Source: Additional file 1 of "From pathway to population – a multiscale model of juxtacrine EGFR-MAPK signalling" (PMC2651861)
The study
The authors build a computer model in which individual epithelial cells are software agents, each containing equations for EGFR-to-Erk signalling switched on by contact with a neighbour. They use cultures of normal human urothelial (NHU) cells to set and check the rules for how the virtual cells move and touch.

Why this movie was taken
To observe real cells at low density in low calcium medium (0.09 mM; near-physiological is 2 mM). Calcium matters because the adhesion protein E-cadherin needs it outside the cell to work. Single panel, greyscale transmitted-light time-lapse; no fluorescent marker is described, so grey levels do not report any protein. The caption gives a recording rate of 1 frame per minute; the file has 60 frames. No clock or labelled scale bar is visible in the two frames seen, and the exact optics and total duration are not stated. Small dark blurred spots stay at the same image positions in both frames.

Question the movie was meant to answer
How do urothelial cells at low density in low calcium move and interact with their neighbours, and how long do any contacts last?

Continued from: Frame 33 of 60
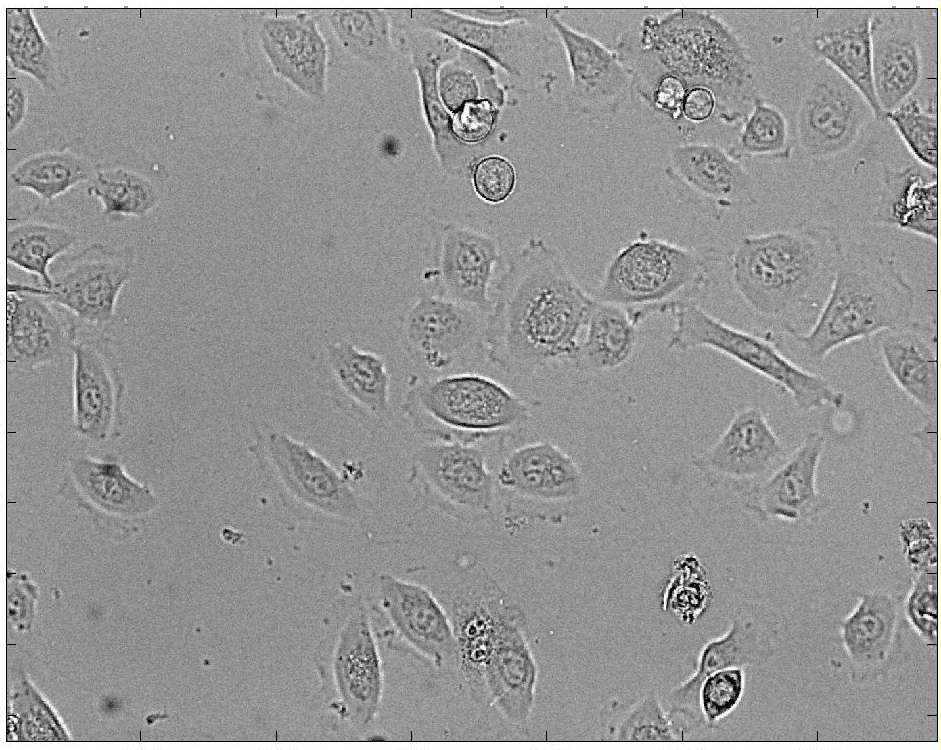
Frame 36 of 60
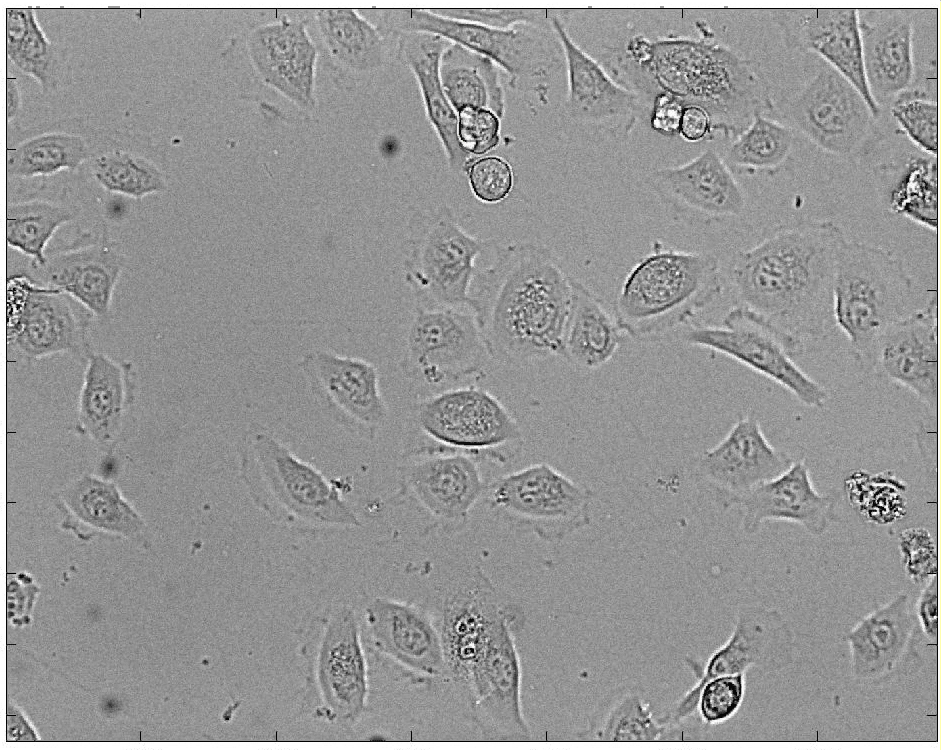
The long strip-shaped urothelial cell is switching from end-to-end reach to sideways protrusion. Its end lamella stayed against the upper oval cell's ruffled edge for one more frame, then withdrew while that edge kept ruffling. As that end narrowed to a retracted tip, ruffles appeared along the upper flank and grew into a broad lamella facing the large spread neighbour. Actin assembly has probably shifted to the flank while myosin-driven contraction and loss of grip shorten the tips. The strip's triangular neighbour withdrew its tapered process over the same frames, so their renewed contact was also brief, as weak E-cadherin would allow.

Below the central oval cell, the parting I described is not quite final: the right partner has stretched again, its tip now reaching or nearly reaching the left cell, although their bodies keep drawing apart. The two lower-right cells remain close even as the lower one swaps its spindle shape for several short corners.

The unspread daughter is still blebbing, and the sphere and the teardrop cell remain undivided, so their fates stay open.

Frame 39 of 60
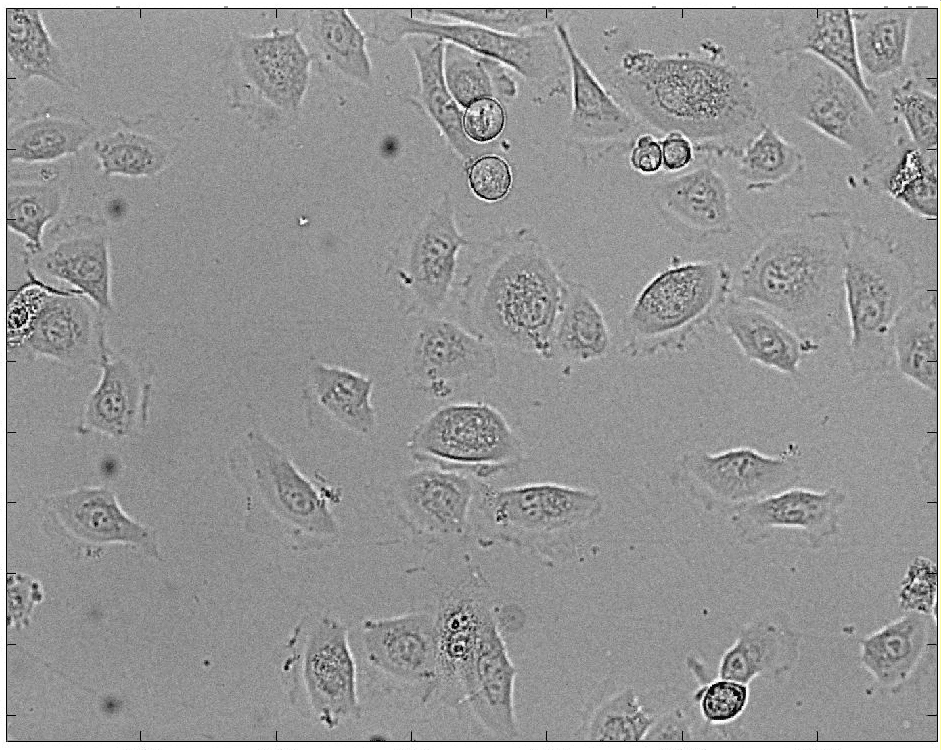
The strip-shaped urothelial cell has finished swapping end-to-end reach for a sideways shift. Its upper-left tip recoiled first, while lamella stayed out on the flank facing the large spread neighbour. The lower tail then shortened over two frames, leaving a compact cell tucked beside that neighbour, its thin edge close to the oval cell's. Flank traction plus myosin-driven tail retraction probably moved it, so losing one contact positioned it for others.

The two lower-right cells drew in their upright corners and lengthened side by side, still together. The right partner below the central oval cell lengthened too, but its tip now ends short of the left cell and their bodies are still drawing apart. Weak adhesion therefore does not rule out persistent contact for one pair while another slowly comes undone.

The blebbing daughter rounded into a smooth sphere within two frames. Its sister passed through this stage before spreading, which favours delayed recovery from division over apoptosis. The nearby sphere and the dark-rimmed cell remain undivided.

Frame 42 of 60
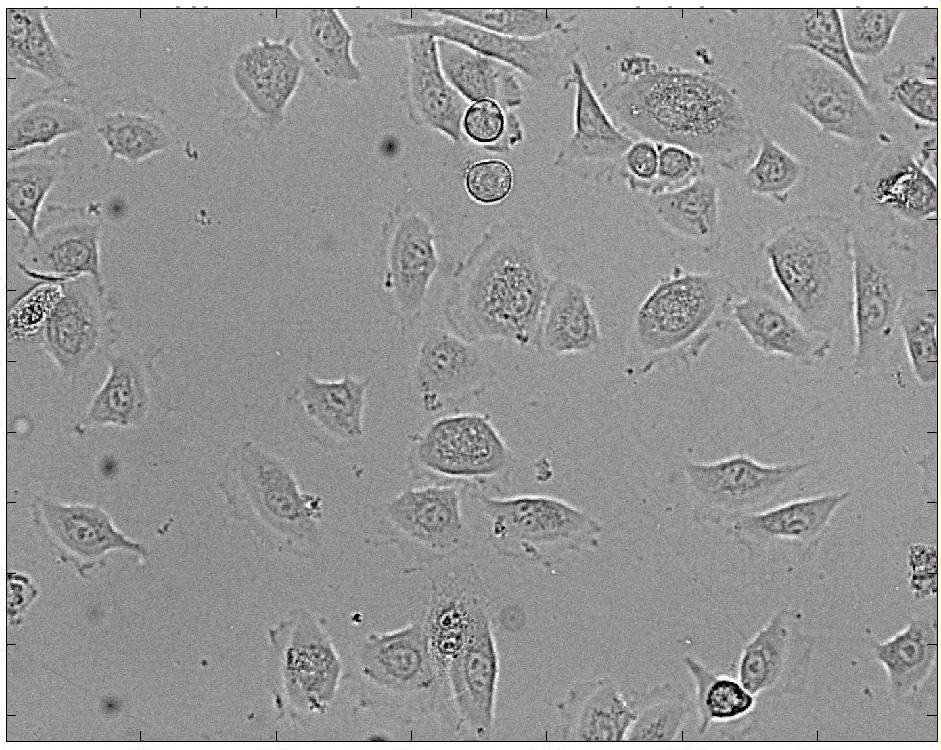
The two sisters beside the large granular cell, formed when the upper-border cell split near frame 25, are settling back onto the substrate some seventeen frames later. Both bodies were still bulging, and one threw a larger lobe; they then smoothed, and a thin ruffled skirt appeared at their edge. The right body has since lost its bright rim and flattened, while the left lags. Cortical contractility is probably falling as actin protrusion and integrin grip return, which confirms a division and not fragmentation or death. The sphere above the central cluster stays undivided.

In that cluster, the upper cell withdrew its pointed process and moved away from its large neighbour, while the smaller partner stayed attached. On the right, the spread neighbour held its broad lamella, then pulled in one side within a single frame, probably by myosin-driven retraction. Contact is again lost edge by edge, as weak E-cadherin would allow.

The dark-rimmed cell now spreads along a tapered process, weakening my suggestion that it was entering mitosis or detaching.

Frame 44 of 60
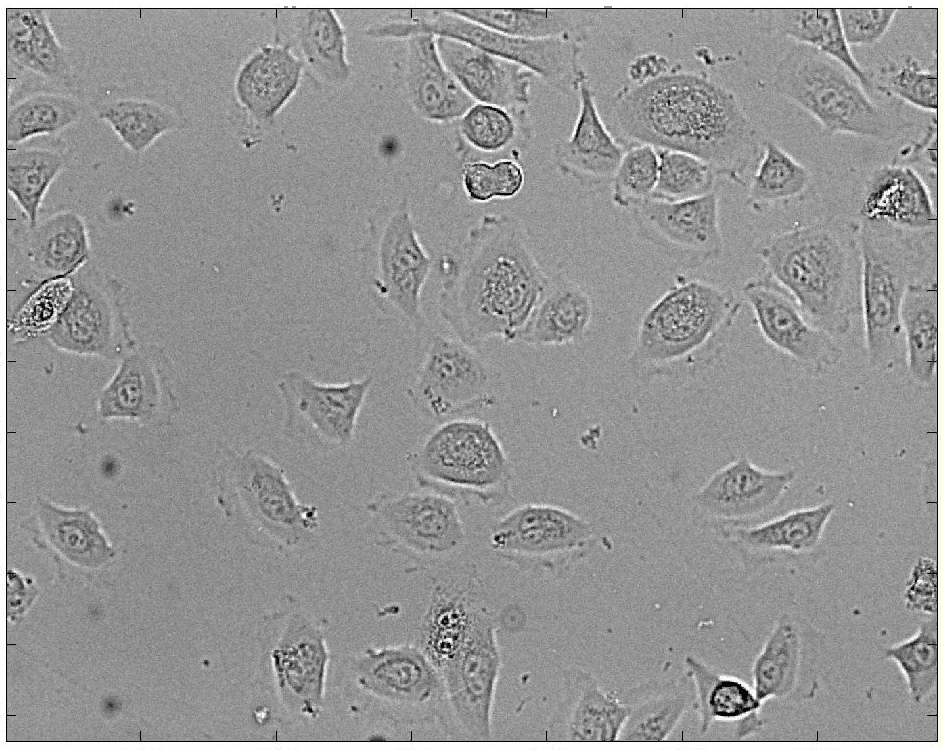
The sphere above the central cluster is dividing, which settles its long-uncertain fate. After staying round for nearly thirty frames, it lengthened into an oval and then pinched symmetrically at the waist, all within two frames. In mitotic cells this fits a rounded phase spent aligning chromosomes, followed by rapid anaphase and actomyosin-ring contraction. Separation into two daughters is not yet visible.

The lagging daughter just above it has lost its sharp refractile rim, as its sister did before spreading, so it too is probably regaining grip. Beside the large granular cell, both sisters have now flattened and still share a tight border, so division products can stay in contact while they respread.

Below the central oval cell, the right partner pulled in its tapered tip in one frame, and the gap from its neighbour widened. The two have been drawing apart by small steps rather than breaking at once, as weak E-cadherin adhesion would allow.

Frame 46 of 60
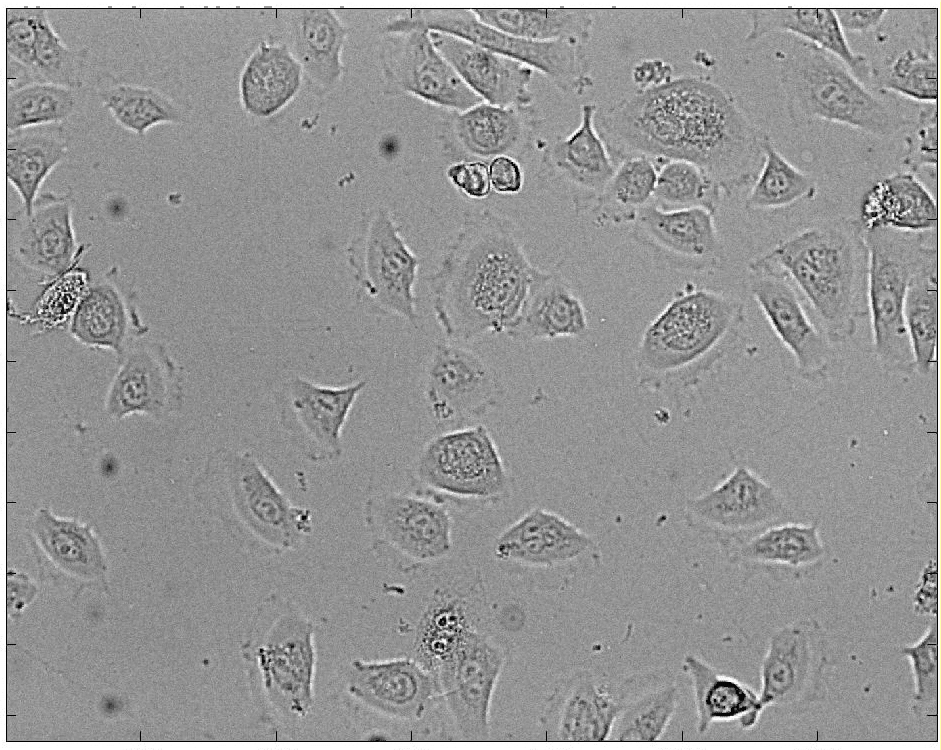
The sphere above the central cluster has completed its cleavage furrow, confirming mitosis. Its pinched waist became a full boundary between two daughters in one frame. Both then carried small bulges on their outer sides, and the left one grew a larger lobe. In other dividing cells, such polar blebs vent pressure from actomyosin contraction, so this blebbing probably belongs to normal cytokinesis. A fine intercellular bridge may remain, because abscission is too small to see here.

The older lagging daughter just above has now flattened and pushed out a ruffled lamella, about thirty frames after its own cleavage, so both of those sisters have respread. Beside the large granular cell, the two sisters are spreading lamella outward on opposite sides while their shared border shrinks to a short contact. Opposed traction is probably pulling them apart, and the remaining contact may be partly weak adhesion and partly the intercellular bridge left by cleavage.

At lower right, the lower spindle recoiled its tapered tip in one frame but stayed close to its neighbour.

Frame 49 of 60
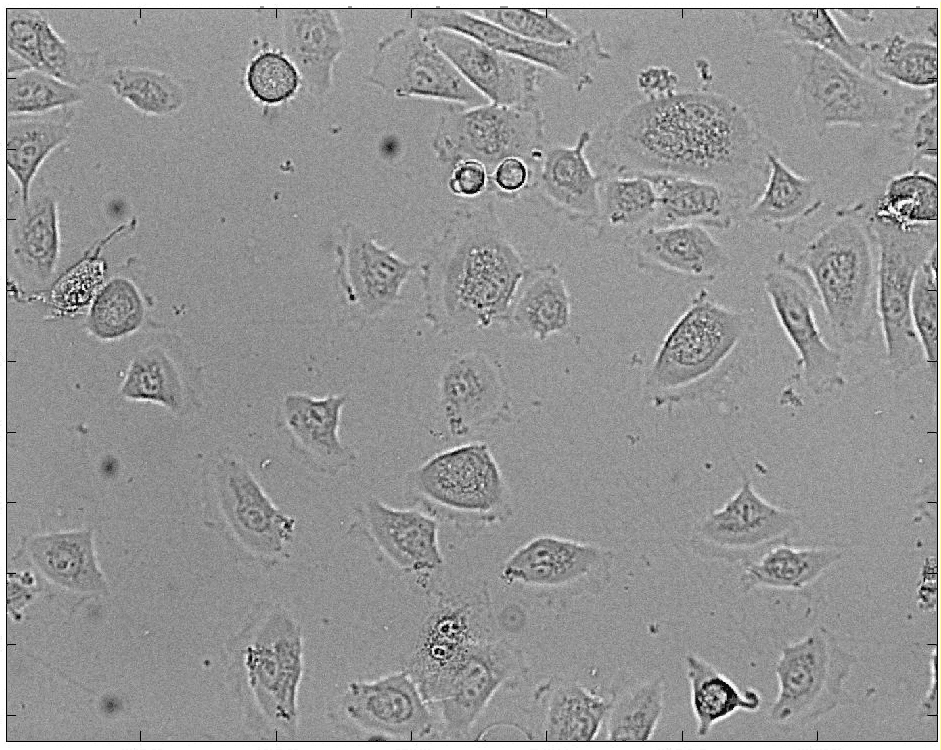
A urothelial cell near the top left, lying apart from the clusters, is rounding up, probably to enter mitosis. It lost its remaining spread edge first, became circular, and by the last frame was a bright-rimmed sphere with a beaded fringe. The cell that later divided looked the same early on, so the beads are probably retraction fibres left as integrin grip shrinks and cortical tension rises. Detachment remains possible until it cleaves.

The new daughters above the central cluster blebbed strongly on their outer sides, then became rounder as a gap opened between them; a faint thread across it may be the intercellular bridge. Here contact inherited from division loosened before either cell respread. The older sisters beside the large granular cell have flattened further and now join only through a short, dark link, probably their own bridge, more than twenty frames after they cleaved.

At the bottom, the dark-rimmed cell's process held its neighbour for two more frames, then let go and curled back as the neighbour moved off. Recoil suggests the process was under tension, with weak E-cadherin adhesion probably unable to resist it.

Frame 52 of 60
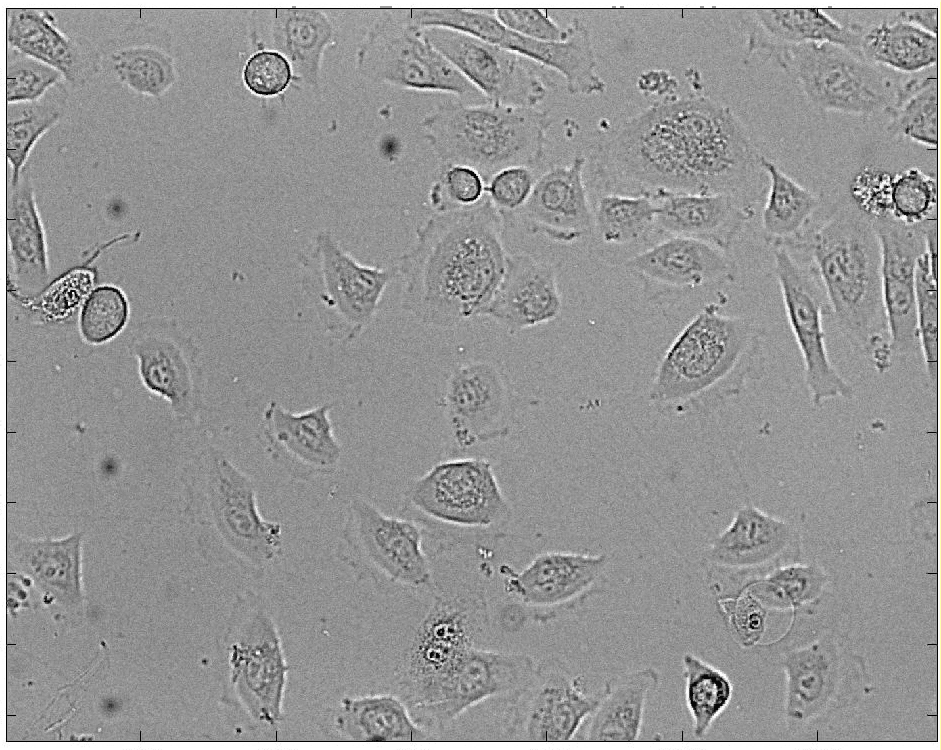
The new daughters above the central cluster are leaving the rounded state while still tethered. The thread between them has become a short, dark link, strengthening my intercellular-bridge reading. Their outer blebs shrank, both lost their bright rims, and the right one grew angular, now lying against the spindle cell beside it. Cortical tension is probably falling before abscission; a sister can meet another neighbour while still tethered.

The undivided sphere near the top left has lost most of its beads, leaving a few straight fibres, probably residual substrate anchors. Beside the granular cell at the left, its partner has drawn in its lamella and become a smooth, sharp-rimmed oval, perhaps also entering mitosis. The dark-rimmed cell resorbed its curled process within two frames.

A cell carrying a huge clear blister drifted in from the bottom, past the dark-rimmed cell to the lower-right pair. It is probably dying, its membrane lifted by swelling, so this overlap is passive, not a crawling encounter.

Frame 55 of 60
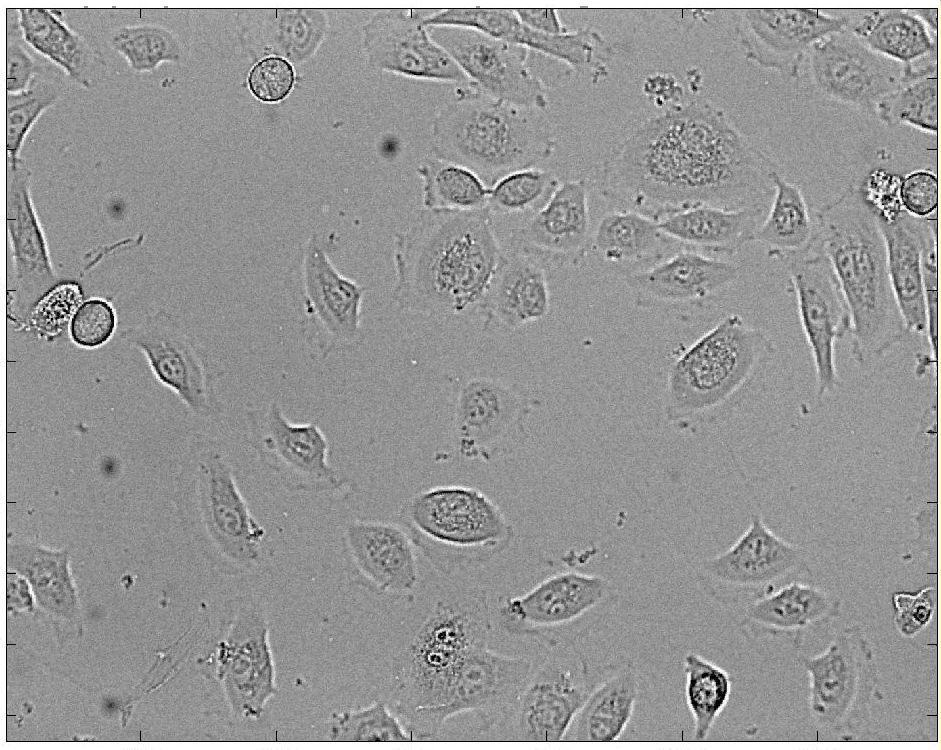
The two new daughters above the central cluster are respreading while still joined, so in these cells recovery of grip can precede abscission. Both stretched from small rounded bodies into ovals, then put out lamella at their outer ends while tapering toward the dark link. That shape suggests traction pulling against an intact bridge. They began spreading about nine frames after furrowing, much sooner than the earlier sisters, so recovery time varies and their inherited contact may outlast rounding.

Beside the granular cell at the left, its partner shrank from an oval into a sphere over three frames, strengthening my suggestion of mitotic entry. The granular cell left its long process behind as a detached strand, probably during retraction or degeneration. The top-left sphere remains undivided.

At lower right, one cell's tapered process recoiled within a frame, but the pair stayed close. The blistered cell drifted past them, then lost its blister abruptly, leaving a shrivelled body; rupture supports death and a passive encounter.

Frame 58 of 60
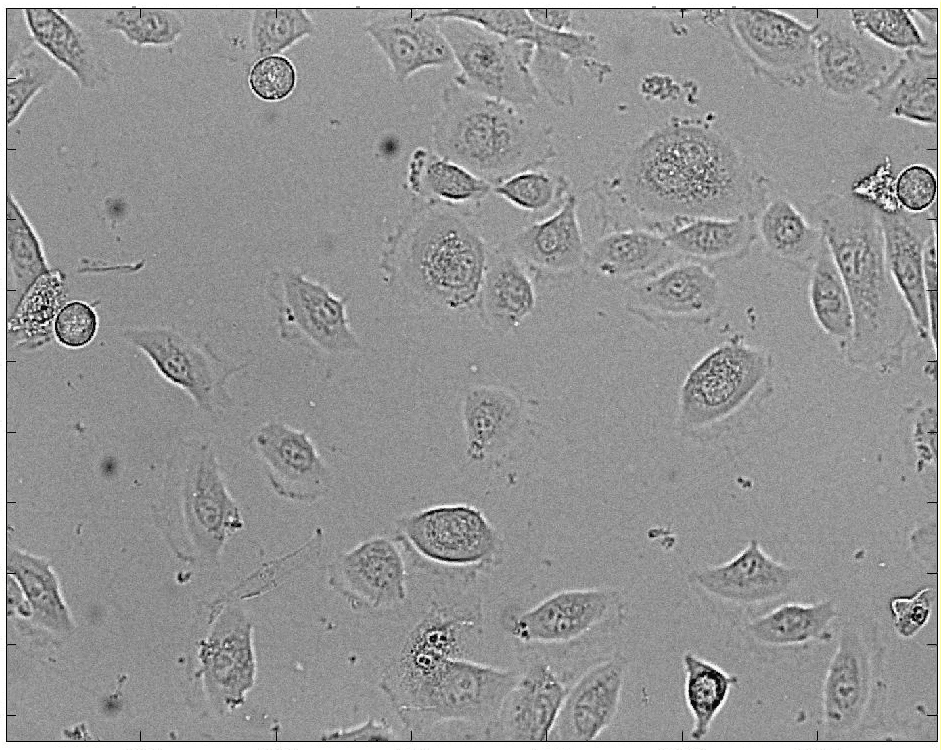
The two daughters are pulling harder on their intercellular bridge as they regain the crawling shape. Their facing ends have tapered to points and the dark link has thinned and lengthened, while the left sister's ruffled outer edge keeps extending away. Opposed traction is probably stretching the bridge; in HeLa cells high bridge tension delays the usual ESCRT-driven cut (PMC9730121), so pulling could break it mechanically instead. A break is not clearly visible.

On the right, a spindle cell recoiled its long tail within one frame, then compacted into an oval pressed against its large spread neighbour. Here tail release went with closer contact rather than separation. Below the central oval cell, the old pair is now well apart, and the left partner instead lies close to the oval cell's tapered end, their thin edges meeting or nearly so: one neighbour has been exchanged for another, as weak, reversible adhesion would allow.

The granular cell at the left has respread beside its spherical partner, so my degeneration reading now looks weak; its shed strand swings freely. That sphere and the top-left one are still undivided, so their mitosis remains unproven.

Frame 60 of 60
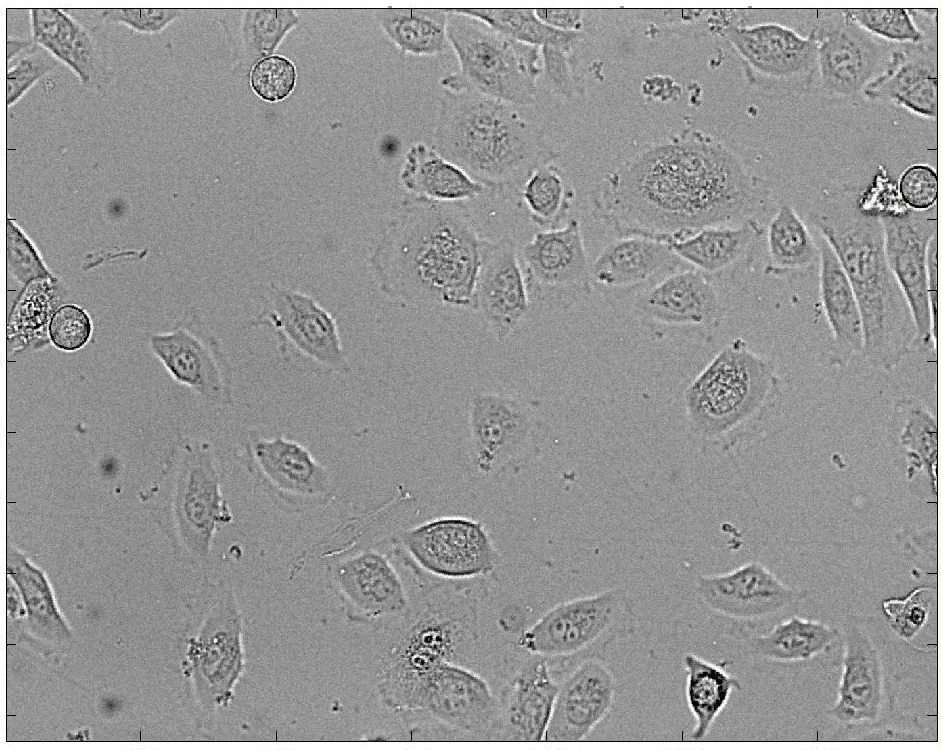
The two daughters have now separated. Their stretched link gave way before frame 59, leaving tapered tips across a gap. By frame 60 the right sister had drawn in its point and become compact with a ruffled edge, while the left stayed elongated. Traction breaking a thinned bridge, or abscission, probably freed them about 15 frames after furrowing began, and tension stored in the bridge would explain the recoil; adherent human fibroblasts take 2–3 hours to abscise (PMC5823655), so at one minute per frame this would be early. The older sisters beside the large granular cell, by contrast, still meet at tapered ends.

The spindle cell below the right sister also withdrew its upward tip, loosening that contact. On the right, the recently compacted cell stretched again along its spread neighbour without letting go, and the central oval cell stays close to its new left-hand neighbour. A solitary spindle on the left held its long tail for one frame, then recoiled it, so release needs no neighbour.

The top-left and left-hand spheres end undivided, their fates unresolved. Overall, contacts ranged from a few frames to much of the movie, some broken and remade, consistent with weak E-cadherin adhesion; without a high-calcium comparison or Erk reporter, neither calcium dependence nor signalling is shown.

